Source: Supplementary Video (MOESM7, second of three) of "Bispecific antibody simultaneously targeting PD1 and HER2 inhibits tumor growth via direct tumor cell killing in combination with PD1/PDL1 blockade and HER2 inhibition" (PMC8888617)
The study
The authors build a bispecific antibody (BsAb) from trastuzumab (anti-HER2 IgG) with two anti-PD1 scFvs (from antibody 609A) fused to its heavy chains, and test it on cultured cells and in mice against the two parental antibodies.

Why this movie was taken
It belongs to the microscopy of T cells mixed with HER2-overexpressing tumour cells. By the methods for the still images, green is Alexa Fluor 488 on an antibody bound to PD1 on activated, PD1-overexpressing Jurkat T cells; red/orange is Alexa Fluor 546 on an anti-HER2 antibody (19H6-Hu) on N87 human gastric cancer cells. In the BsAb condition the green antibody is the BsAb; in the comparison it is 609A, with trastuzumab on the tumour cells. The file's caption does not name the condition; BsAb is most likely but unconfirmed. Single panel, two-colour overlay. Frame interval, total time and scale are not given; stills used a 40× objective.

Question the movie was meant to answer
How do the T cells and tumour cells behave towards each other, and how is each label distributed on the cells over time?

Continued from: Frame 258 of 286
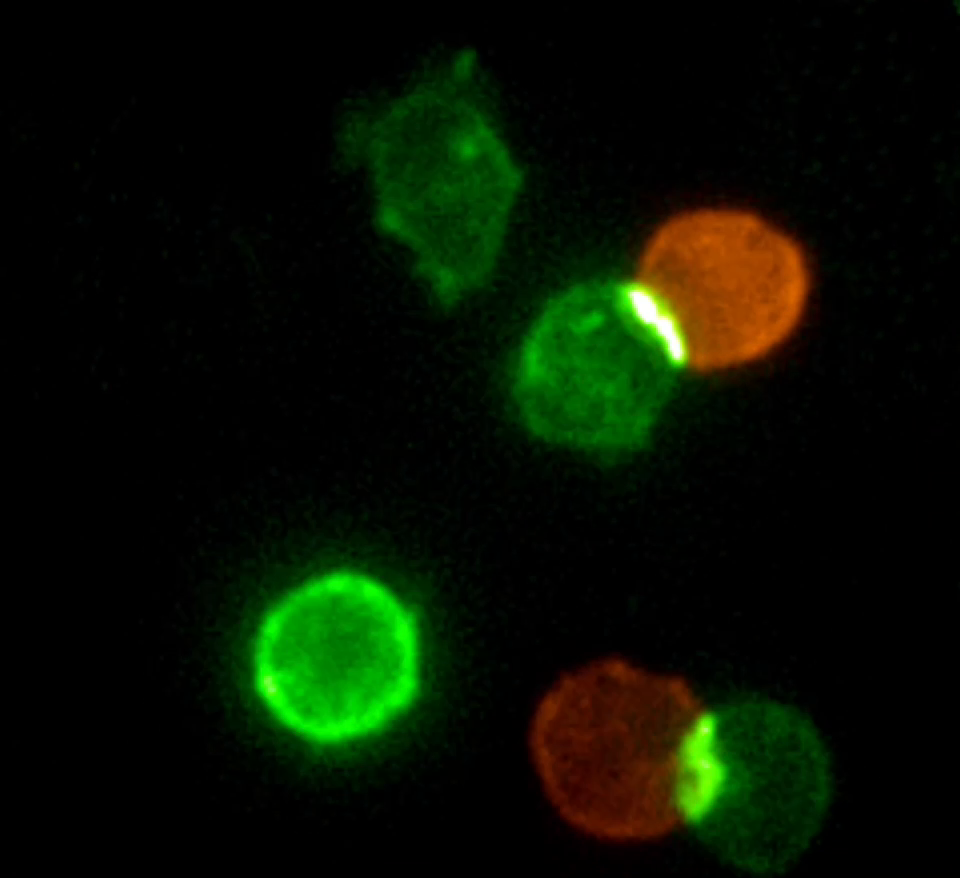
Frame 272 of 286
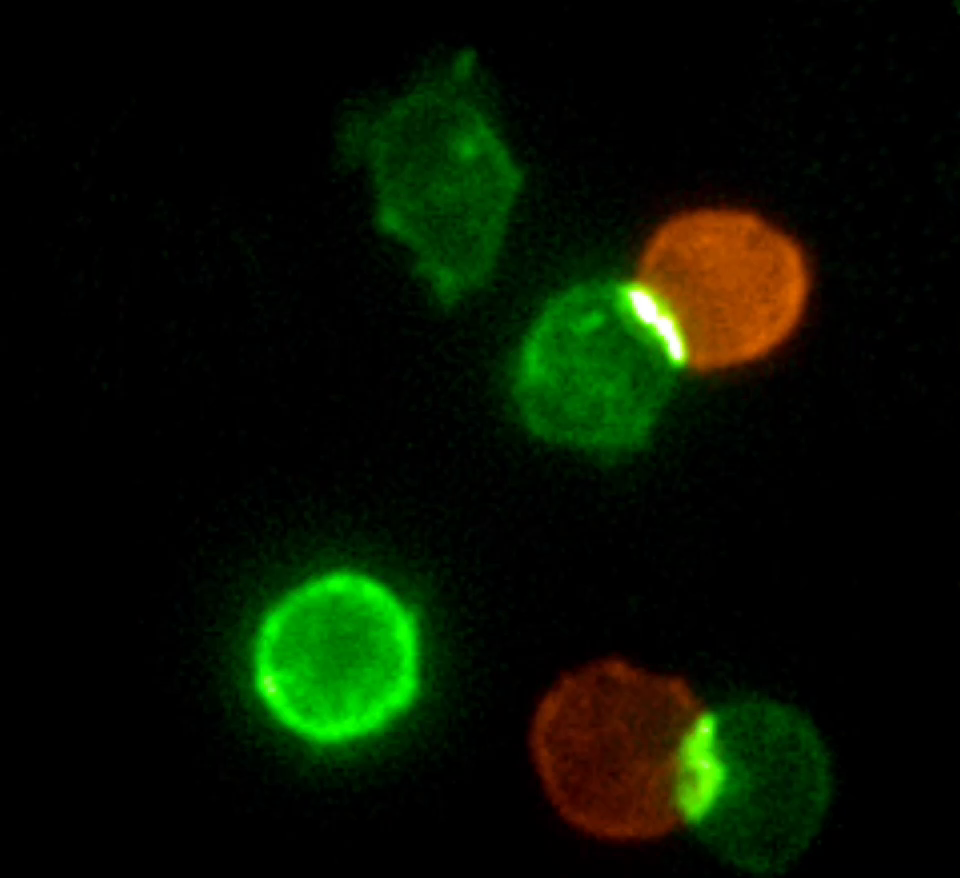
Neither the T cells nor the tumour cells visibly changed over this interval. The saturated PD1 band, the PD1-poor gap in the lower junction, the short streak inside the upper T cell and the unattached T cell's end points all keep the same form. That T cell had reshaped at each recent acquisition, so this is most likely another held image and adds no evidence on contact durability or the streak's identity.

Across the distinct acquisitions so far, both original pairs have stayed docked, and strong, lasting PD1 gathering has occurred only at their junctions. That favours the bispecific condition: 609A alone has no HER2-binding arm, so its label would have less reason to concentrate opposite HER2. The movie cannot confirm this by itself, because both pairs were already touching at the start, no new contact has clearly formed, and the parental-antibody comparison is not shown here.

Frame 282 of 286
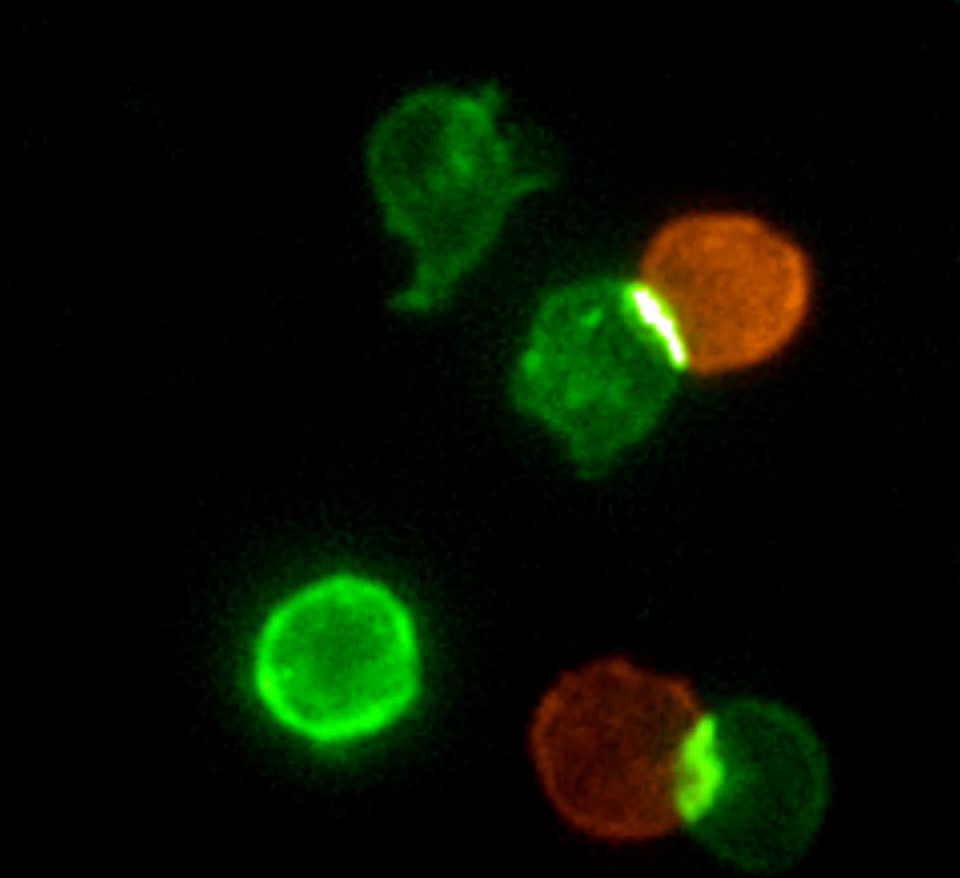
Both tumour-bound T cells stay docked while the upper one reshapes its free surface again. In a single new acquisition, held for the rest of the interval, it draws its blunt edge, well away from the junction, into a stubby protrusion and becomes angular, with PD1-bright patches on its far flank and across its body, probably folds. Its saturated PD1 band looks more even but no longer, so this cortical activity neither peels nor widens the contact. The internal streak stays put, still either a fold or an internalised compartment.

The unattached T cell swaps its far-side sheet for a thin point and faint veil toward the upper tumour cell, while its other end narrows into a hooked tail. This resembles the front-and-tail shape of a crawling T cell, but its earlier reversals favour undirected probing. The point stops short of HER2 and gathers no label.

The lower junction keeps its extent, but its PD1-bright foci fade and the PD1-poor gap is less distinct, favouring tilt, focus or uneven fit. The free T cell has lost its very bright rim point and has no cap.

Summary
If this is the bispecific, it grips PD1 on the T cell and HER2 on the tumour cell, so mobile PD1 probably becomes trapped wherever the two membranes meet. Frame numbers must stand in for time: the interval is unknown, and the 286 frames hold only 19 distinct images, each repeated for about 15 frames.

At frame 1, both T cell–tumour cell pairs already touch, without clear label enrichment. At frame 16, PD1-bound antibody gathers at the upper junction, with a faint strip at the lower; by frame 31 it is clearly gathered at both. The upper band is nearly uniform and saturates the display from frame 46, so later capture is hard to judge.

Both pairs stay docked to frame 282. The upper band lengthens from about 45% of a cell diameter at frame 46 to about 55% by frame 184, then stops. The lower strip grows from about 45% at frame 31 to nearly 60% by frame 154 and roughly doubles in width. The upper T cell keeps remodelling its free surface. The unattached T cell probes and reverses repeatedly, and the free T cell stays mostly round and uncapped.

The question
The movie answers this partly. It clearly shows that two T cells remain attached to HER2-positive cells and that PD1-bound antibody moves from an even rim distribution into the junctions (frames 1, 16–46, 71, 139, 211, 282). HER2 gathering is not supported. The apparent HER2 rise in the upper band appears only where the PD1 label saturates the display, as also happens on the free T cell, and where the lower strip is unsaturated HER2 is no stronger than on the free tumour rim. T cells without tumour contact form no comparable cap.

This favours bispecific bridging but does not prove it: the condition is unconfirmed, both contacts predate the movie, and there are only two. The two companion movies, also unnamed, show T cells newly meeting tumour cells and then gathering label, so they strengthen the link to contact but provide no negative control. In other work, a different PD1×HER2 bispecific paired activated T cells with N87 cells while its parental antibodies, alone or combined, did not (PMC10602533). This movie shows no tumour-cell death, and neither PD1 blockade nor T-cell activation is measured.

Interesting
First, the tumour-bound T cells' surfaces away from the junction lose about 40% (upper) and 45% (lower) of their displayed signal between frames 1 and 282, while the free T cell loses under 10% overall. Junctional capture may drain PD1 from elsewhere, perhaps reducing what PD-L1 could engage. Confidence is moderate to high, since focus, partial saturation and some bleaching contribute. Test with z-stacks, total-signal measurements without saturation, and photobleaching recovery at junction and rim.

Second, the upper T cell carries an internal spot or streak that recurs in most images from about frame 76 to 282. Crosslinked PD1 may be internalised, or the membrane may be folded. The unattached T cell carries a similar compact spot from frame 154 to 272 without tumour contact, so HER2 bridging need not cause it. Test with acid stripping, a pH-sensitive antibody label and endosome markers.

Third, two PD1-bright foci appear in the lower junction at frame 184, fade at 199, return from 212 to 272 and fade again at 273. PD1 may form clusters within the contact instead of a uniform sheet. Confidence is low, because a small focus change or stacked membrane could make them come and go. Test with fast z-stacks at unsaturated exposure and a membrane dye.

